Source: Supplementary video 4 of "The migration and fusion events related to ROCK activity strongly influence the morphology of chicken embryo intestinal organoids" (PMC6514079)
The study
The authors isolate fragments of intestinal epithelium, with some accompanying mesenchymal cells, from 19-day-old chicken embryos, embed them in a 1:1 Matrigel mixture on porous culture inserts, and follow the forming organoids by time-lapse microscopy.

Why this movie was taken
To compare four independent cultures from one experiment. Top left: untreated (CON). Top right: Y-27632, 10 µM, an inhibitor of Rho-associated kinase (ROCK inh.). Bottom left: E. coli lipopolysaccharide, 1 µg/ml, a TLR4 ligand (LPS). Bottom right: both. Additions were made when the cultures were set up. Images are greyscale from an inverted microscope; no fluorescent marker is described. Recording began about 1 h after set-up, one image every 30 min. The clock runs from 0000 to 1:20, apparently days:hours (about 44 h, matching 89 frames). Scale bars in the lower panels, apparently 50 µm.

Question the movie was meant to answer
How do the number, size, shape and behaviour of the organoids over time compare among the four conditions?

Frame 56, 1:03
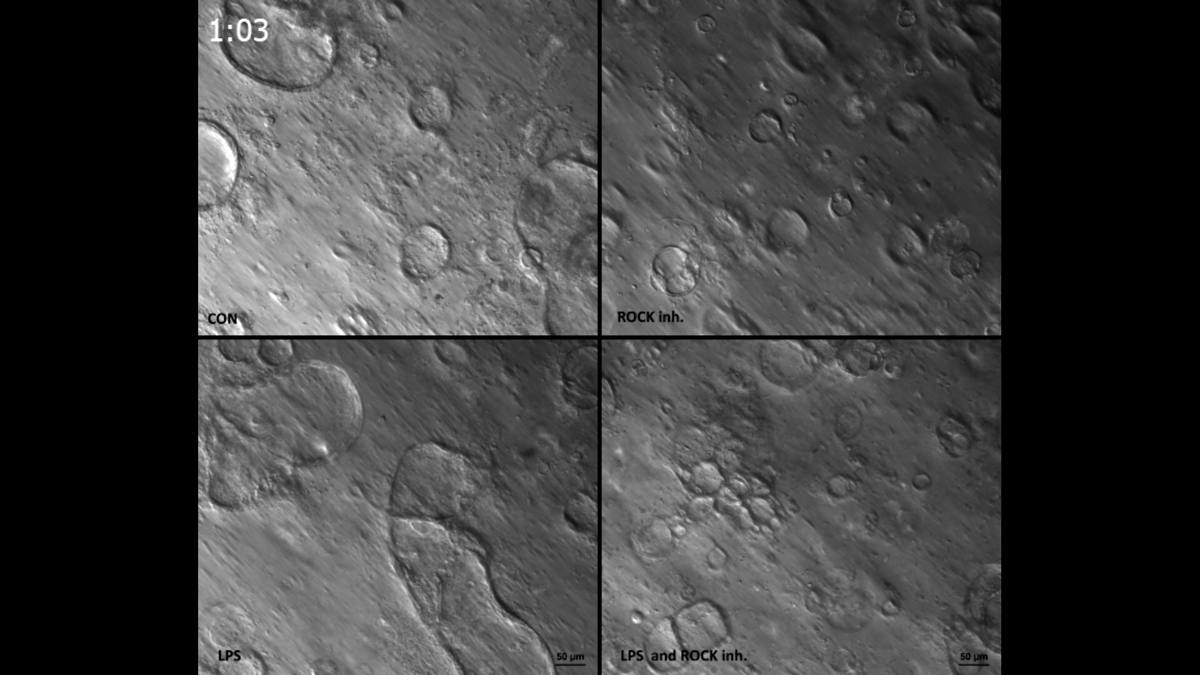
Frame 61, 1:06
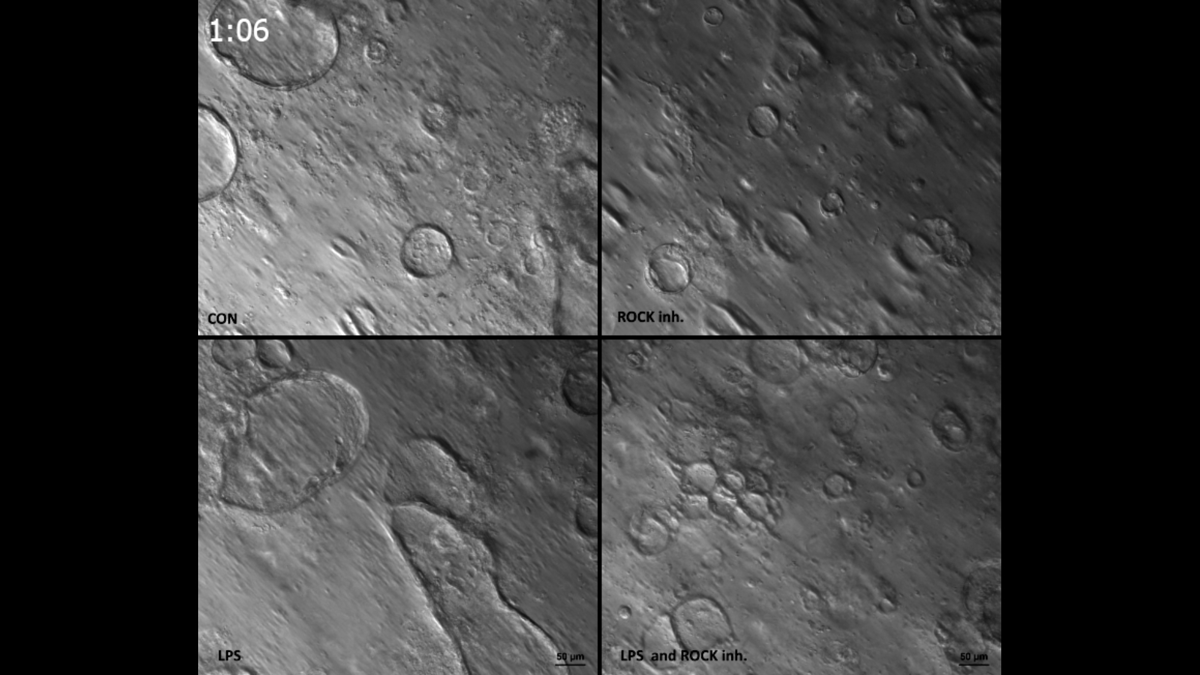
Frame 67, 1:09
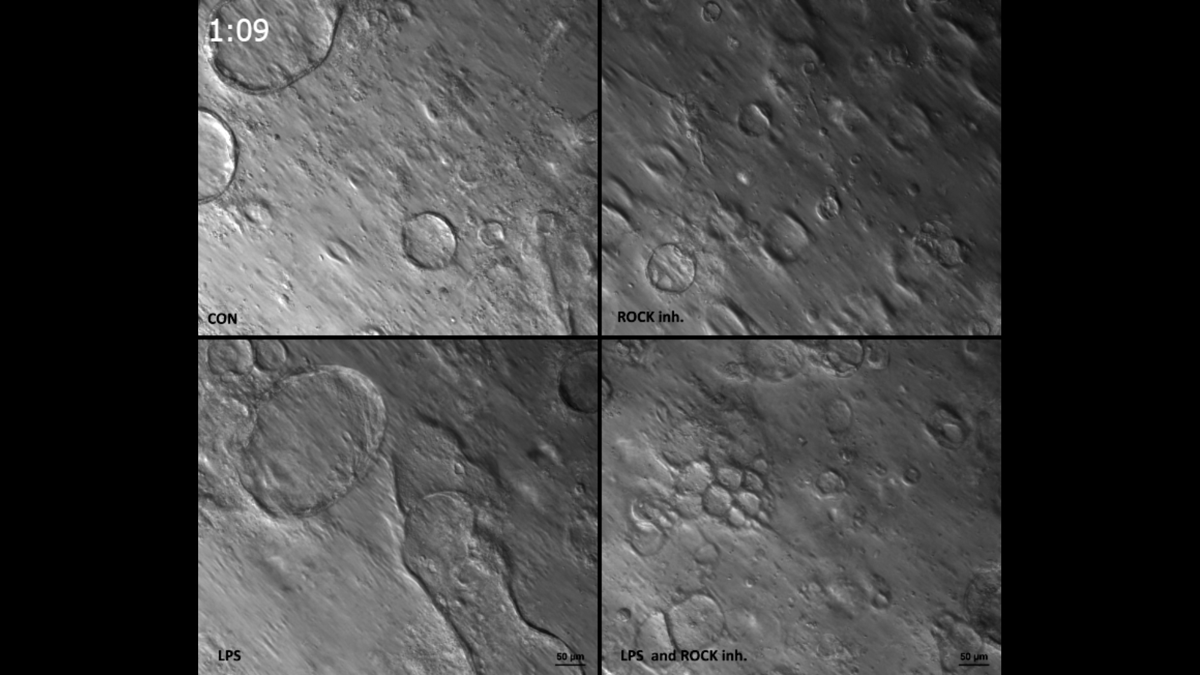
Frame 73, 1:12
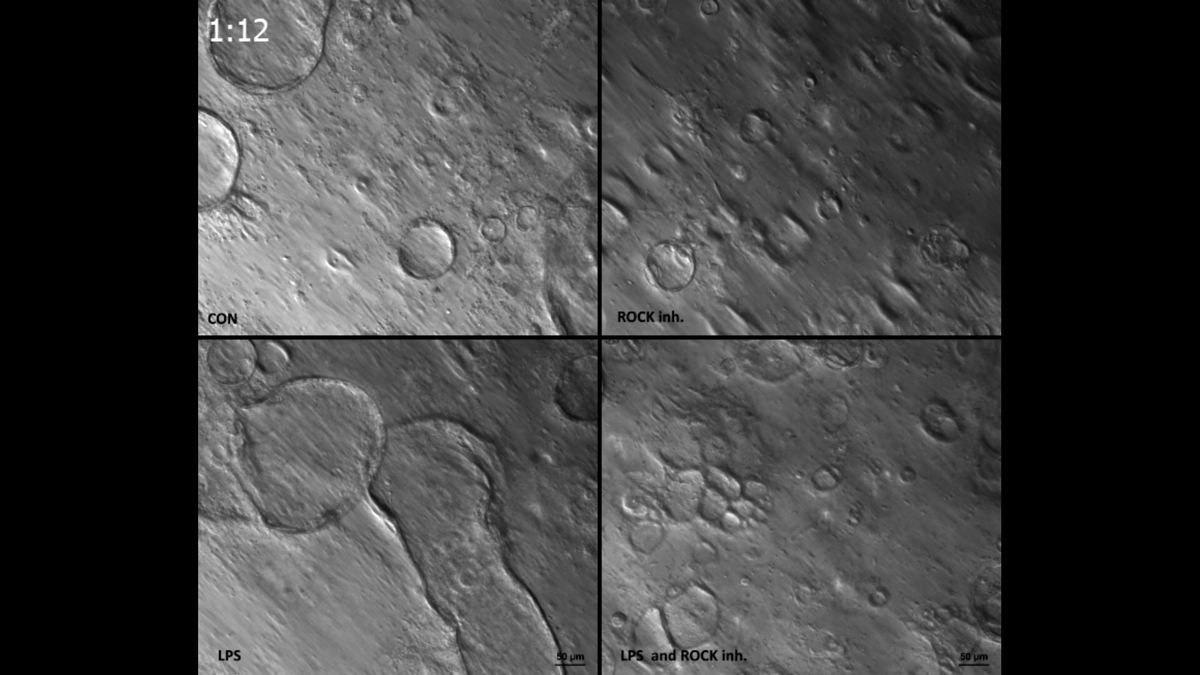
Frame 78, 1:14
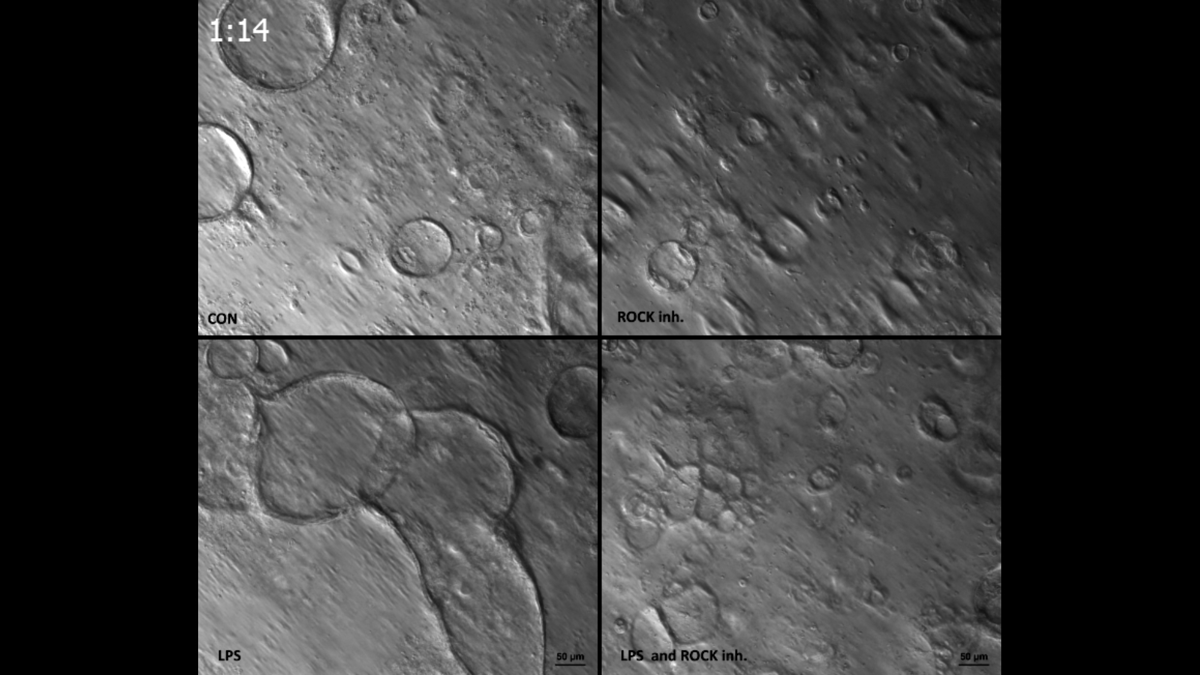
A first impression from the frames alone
Sacs may join by telescoping: a pressurised tip advances inside a slack neighbour. Seen: the central sac slackens and its outer wall crumples. The domed tip of the elongated sac then advances under that wall, so two nearly parallel contours are present at frame 71. Only a fold along the outer wall remains by frame 73, and the crumpled wall smooths by frame 76. No gap opening in the middle of a flat septum is seen. Inference: the stiffer sac may push into a leaky or slack one, slide along its inner wall, and either open into it or end as a double-walled pocket. The notes treat this as ordinary wall opening. An intussusception-like route would reuse the old wall and could leave a two-layered epithelium or inverted polarity between the layers. A single image plane cannot prove nesting.

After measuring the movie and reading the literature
Shared wall bulges, opens at edge, folds back
In one joining of two fluid-filled chick gut organoids, the wall between them bulged into the slacker-looking one and stopped being visible along one edge, and the remaining flap moved up to the outer wall until the two could not be told apart, with no sign in this focal plane of one sac staying nested in the other.

What cannot be tested here comes first: this is one focal plane without labels, so pressure, lumen connection, depth and polarity are inferred. An attempt to show that the receiving sac deflated was uninformative.

Two organoids in the LPS culture lie end to end: an elongated sac and a smaller central sac. The first reader proposed that they join by telescoping.

Much of the description holds for this one event. The shared wall is nearly flat in frames 54-58 and domed into the central sac by 62-66, while that sac's outer wall dents. By frame 71 two almost parallel contours run along its right side. Drift is small and no frames repeat.

The reader saw no opening. Yet the dome appears complete to the left wall through frame 66 and free at its left end from 67. The left shoulder's contour falls to background in 67-68 while the rest stays strong. Shading makes this direction weak, so I tested it on intact organoids: one in the control panel keeps its wall above background in 7 of 7 frames, but one in the ROCK panel is a poor control, and by the stricter measure the shoulder is already marginal at 66. Edge opening is therefore likely, not certain.

The inner contour at frame 71 is most simply the rest of the shared wall, hinged at the lower right. Its spacing from the outer wall shrinks from 38 to 15 px over frames 67-77, then one line remains. The flap did not shorten, which fits folding against the wall better than retraction and leaves telescoping open.

Of five joinings examined, the wall domed in three, opened from one edge with a remnant in three, and showed the whole sequence in two: this one and one in Suppl. video 1. One wall opened nearly flat. In Suppl. video 2 an end sac became a crescent before its wall vanished, without a visible hole. So the sequence is one route among several, and it is not specific to LPS. Double contours alone are weak evidence: the neighbouring interface shows them in frames 76-80 without joining.

The paper counts fusions and prints this field at days 0, 1 and 2 but not this sequence. The nearest known work describes one lumen growing as its neighbour shrinks before the junctions between them break; light-sheet imaging showed openings that expand into one monolayer. What is left as new is only the remnant lying along the outer wall, in two of five.

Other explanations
1. True telescoping with an intact tip and a double wall or pocket (about 17%). For: parallel contours closing from 38 to 15 px; flap not shortening; low contrast could hide an intact left shoulder; Suppl. video 2 squeezes an end sac to a crescent with no hole seen. Against: left shoulder at background in 67-68; no nested contour after 77.
2. Sacs stacked at different depths (about 13%). For: at the neighbouring left/central interface two contours diverge in frames 76-80 and return to one septum, without joining, so double contours here need not mean nesting. Against: tapering flap with one free end and a single-looking head afterwards.
3. Focus or shading artefact alone (about 5%). For: strong directional shading. Against: continuous tracks over 10 frames and little drift; edge opening in Suppl. video 1 under different imaging contrast.

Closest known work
Nearest: PMC12238380 (opened). Neighbouring lumens in MDCK cysts and pancreatic spheres fuse by breaking the junctions between them; one lumen grows while its neighbour shrinks beforehand, attributed to luminal pressure. Same: unequal pair, then loss of the shared wall. Differs: lumens within one cyst; no flap moving to an outer wall in the passages read.
PMC7903752 (opened): light-sheet imaging of ductal organoids; touching monolayers form an opening that expands as cells migrate into one monolayer; ducts inside large organoids retract and rupture. Differs: no dome into a slack partner in the passages read.
PMC8097322 (opened): airway organoid fusion in three stages; no telescoping in the passages read.
Sebrell et al. 2018, cited by the source for gastric spheroids that rupture and fuse, was not found in three searches and not read.
Left as new: only the visible fate of the remnant, brought parallel to the outer wall before it is lost, in 2 of 5 joinings.

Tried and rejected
Central-sac area outlines: poor fit, no trend, dropped. Automatic scale-bar reading mixed text with the bar, so micrometres are approximate. Circle fits for 69-71 no longer describe the dome and are unused for the lost edge. The first shading control was misplaced and void; repeated correctly. Searches for telescoping cyst fusion returned nothing relevant.

